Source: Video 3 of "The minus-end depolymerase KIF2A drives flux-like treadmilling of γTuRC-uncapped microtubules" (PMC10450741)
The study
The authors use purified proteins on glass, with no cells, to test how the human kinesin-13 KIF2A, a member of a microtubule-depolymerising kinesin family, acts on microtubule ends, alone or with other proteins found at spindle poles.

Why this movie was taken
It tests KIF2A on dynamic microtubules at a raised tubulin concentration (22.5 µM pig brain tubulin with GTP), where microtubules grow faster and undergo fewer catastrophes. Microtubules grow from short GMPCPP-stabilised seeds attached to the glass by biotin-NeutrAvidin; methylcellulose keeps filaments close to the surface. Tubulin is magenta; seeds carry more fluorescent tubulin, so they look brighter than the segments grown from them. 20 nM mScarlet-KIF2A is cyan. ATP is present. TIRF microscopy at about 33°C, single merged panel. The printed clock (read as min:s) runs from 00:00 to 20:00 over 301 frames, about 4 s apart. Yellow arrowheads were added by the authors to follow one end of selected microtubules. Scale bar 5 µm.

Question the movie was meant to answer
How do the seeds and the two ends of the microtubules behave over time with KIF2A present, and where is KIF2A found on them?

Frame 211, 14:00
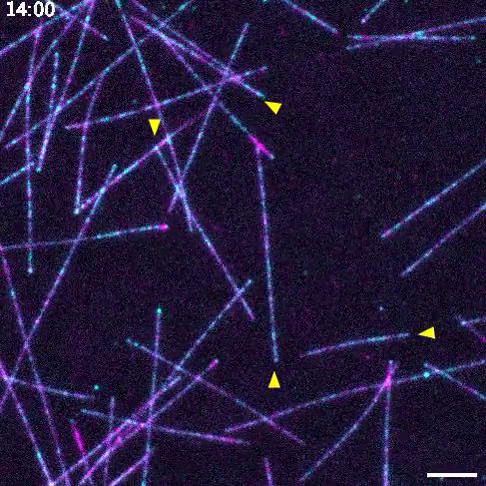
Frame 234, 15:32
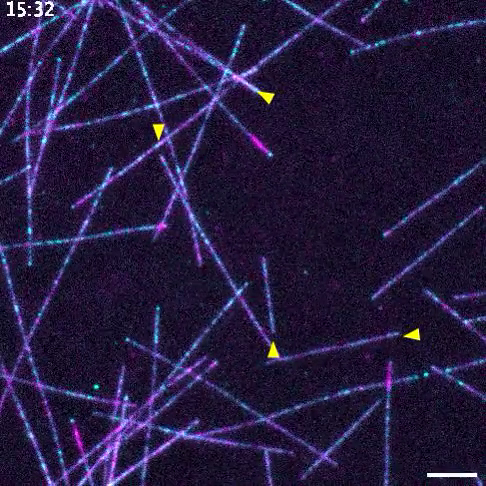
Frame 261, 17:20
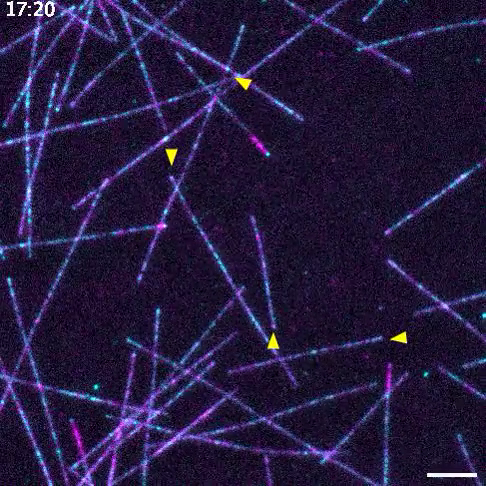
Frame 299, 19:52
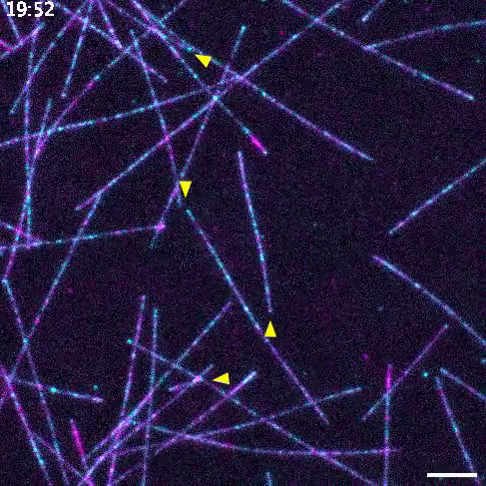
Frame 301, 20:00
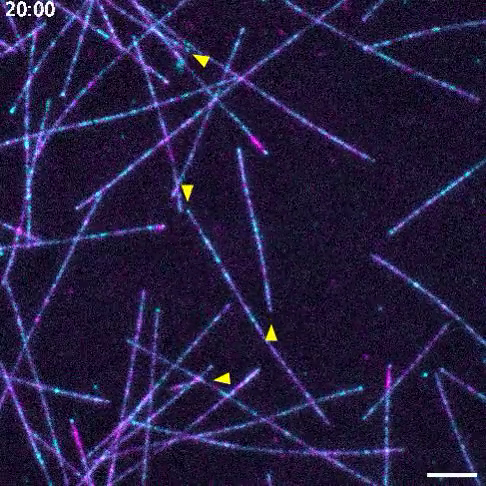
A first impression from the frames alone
A slowly trimmed minus end switches to runaway loss while its plus end has been growing. The marked end receded steadily for minutes. It then lost about 15 µm between 19:00 and 19:40, with a halting start and a peak near 50 µm/min, leaving a 3-4 µm stub. The plus end had advanced over the same interval, so sliding does not explain it. The peak matches a plus-end catastrophe in this movie (about 40 µm/min), and no steady KIF2A cap leads the shrinking end. This suggests minus ends have two states: enzyme-limited trimming, and intrinsic GDP-lattice collapse after something restraining is lost. The halting start looks like a threshold being crossed. The cause is a guess; photodamage or a lattice defect could also do it.

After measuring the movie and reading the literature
Slowly trimmed filament end suddenly collapses, as paper reports
In one of four marked microtubules, an end trimmed slowly for minutes in the presence of the enzyme KIF2A suddenly fell apart roughly twenty times faster, which is real but is already described and plotted by the authors as an occasional fast phase.

What this cannot show comes first: the cause of the burst is untested. The files hold no control without KIF2A, no inactive enzyme, no light series and no polarity marks. The one cause test available, a fall of KIF2A at the tip, came out negative: raw tip/lattice signal averaged 0.99 in the slow phase, 1.17-1.19 just before onset and 0.98-1.56 in the burst (p = 0.16), and relative to tubulin it was higher in the burst. This neither supports the "something restraining is lost" idea nor clearly reproduces the authors' statement that KIF2A is not accumulated in fast phases; with 6 burst frames from a merged video it is weak evidence either way.

The event itself is real. In 1 of 4 arrowed microtubules, a minus end receding at about 1-1.7 µm/min sped up from about frame 287, nearly paused around frames 290-292, and lost about 15-16 µm in roughly 36 s. The other three arrowed ends showed nothing comparable. Regression gives 38 µm/min, against 44-52 µm/min in four selected clean plus-end catastrophe fits; other fits scattered or failed. Static speckles rule out sliding, and the opposite end's growth, catastrophe and regrowth mark it as the plus end. Peak speed and the final stop are less certain because the arrow and crossings hide the tip.

A possible second case at frames 216-223 is not a clean repeat: it dropped 3 µm in one frame where another filament met it, so breakage is possible. Sampled frames of Videos 2, 5 and 7 showed none, but they hold few seedless minus ends.

The simplest reading is a slip from slow trimming into ordinary fast depolymerisation; faster stripping by the enzyme and a local defect remain open.

The source paper already reports this. It describes slow loss with "occasional phases of more rapid shrinkage during which KIF2A was not accumulated", citing Fig. 3B and this video. Fig. 3B marks such phases; its first 20 nM kymograph has the same shape, at a lower speed by my reading. The discussion calls the slow-down mechanism unknown. Figs 2, 4 and S3 add no further bursts. Searches found no closer paper, though expected ones were missing from the index. What is left as new is one speed and one inconclusive tip measurement, so the score is low.

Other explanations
1. Sliding or focus loss: excluded by static speckles and unchanged neighbours. <2%.
2. Marked end is a plus end: the other end grows, catastrophes and regrows, the marked end never grows, and the legend says arrows track depolymerising minus ends. About 3%. No polarity mark exists.
3. KIF2A strips the end faster in the burst: not excluded; KIF2A at the tip was not lower in the burst than before. Against it: speed near intrinsic plus-end catastrophe. About 20%.
4. Defect or photodamage as trigger: no gap ahead of the end in f283-292; untested otherwise. About 15% as a trigger, compatible with the best explanation.
5. Crossing filaments: onset is not at a crossing and the end passes the first one; the stop coincides with a multi-filament crossing hidden by the arrow, so rescue there is untested.

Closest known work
PMC10450741 (opened; source paper) is the nearest: same event class, same movie cited. Left as new: only the instantaneous speed of one burst against plus-end catastrophes, and a tip KIF2A measurement in that one filament that does not show the reported loss of accumulation. No other paper was opened. Arpağ et al. 2020 (MCAK treadmilling with other proteins) is known only through the source text; a title search did not find it. A search for minus-end stability work did not return the paper sought; PMC10187237 / PMC10945504 were seen as abstract openings only.

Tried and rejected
Field survey: 196 loss hits, 89 longer elongated ones viewed as kymographs; most readable ones are plus-end catastrophes. Not scored blind and insensitive to slow bursts, so no frequency is claimed.
Second case, f216-223: my earlier reading of about 10 µm/min is replaced. Tracking gives a 29 px (3 µm) drop in one frame, then slower loss, about 15 µm/min overall to f222; the end was not receding steadily before and another filament met it at the drop, so breakage or detachment is possible, and polarity rests only on the other end having grown earlier. It is not counted as a clean repeat.
KIF2A loss before onset: tested twice, not found.
Tip tracking behind the arrow and at crossings failed and was supplemented by eye; contaminated regressions were discarded.

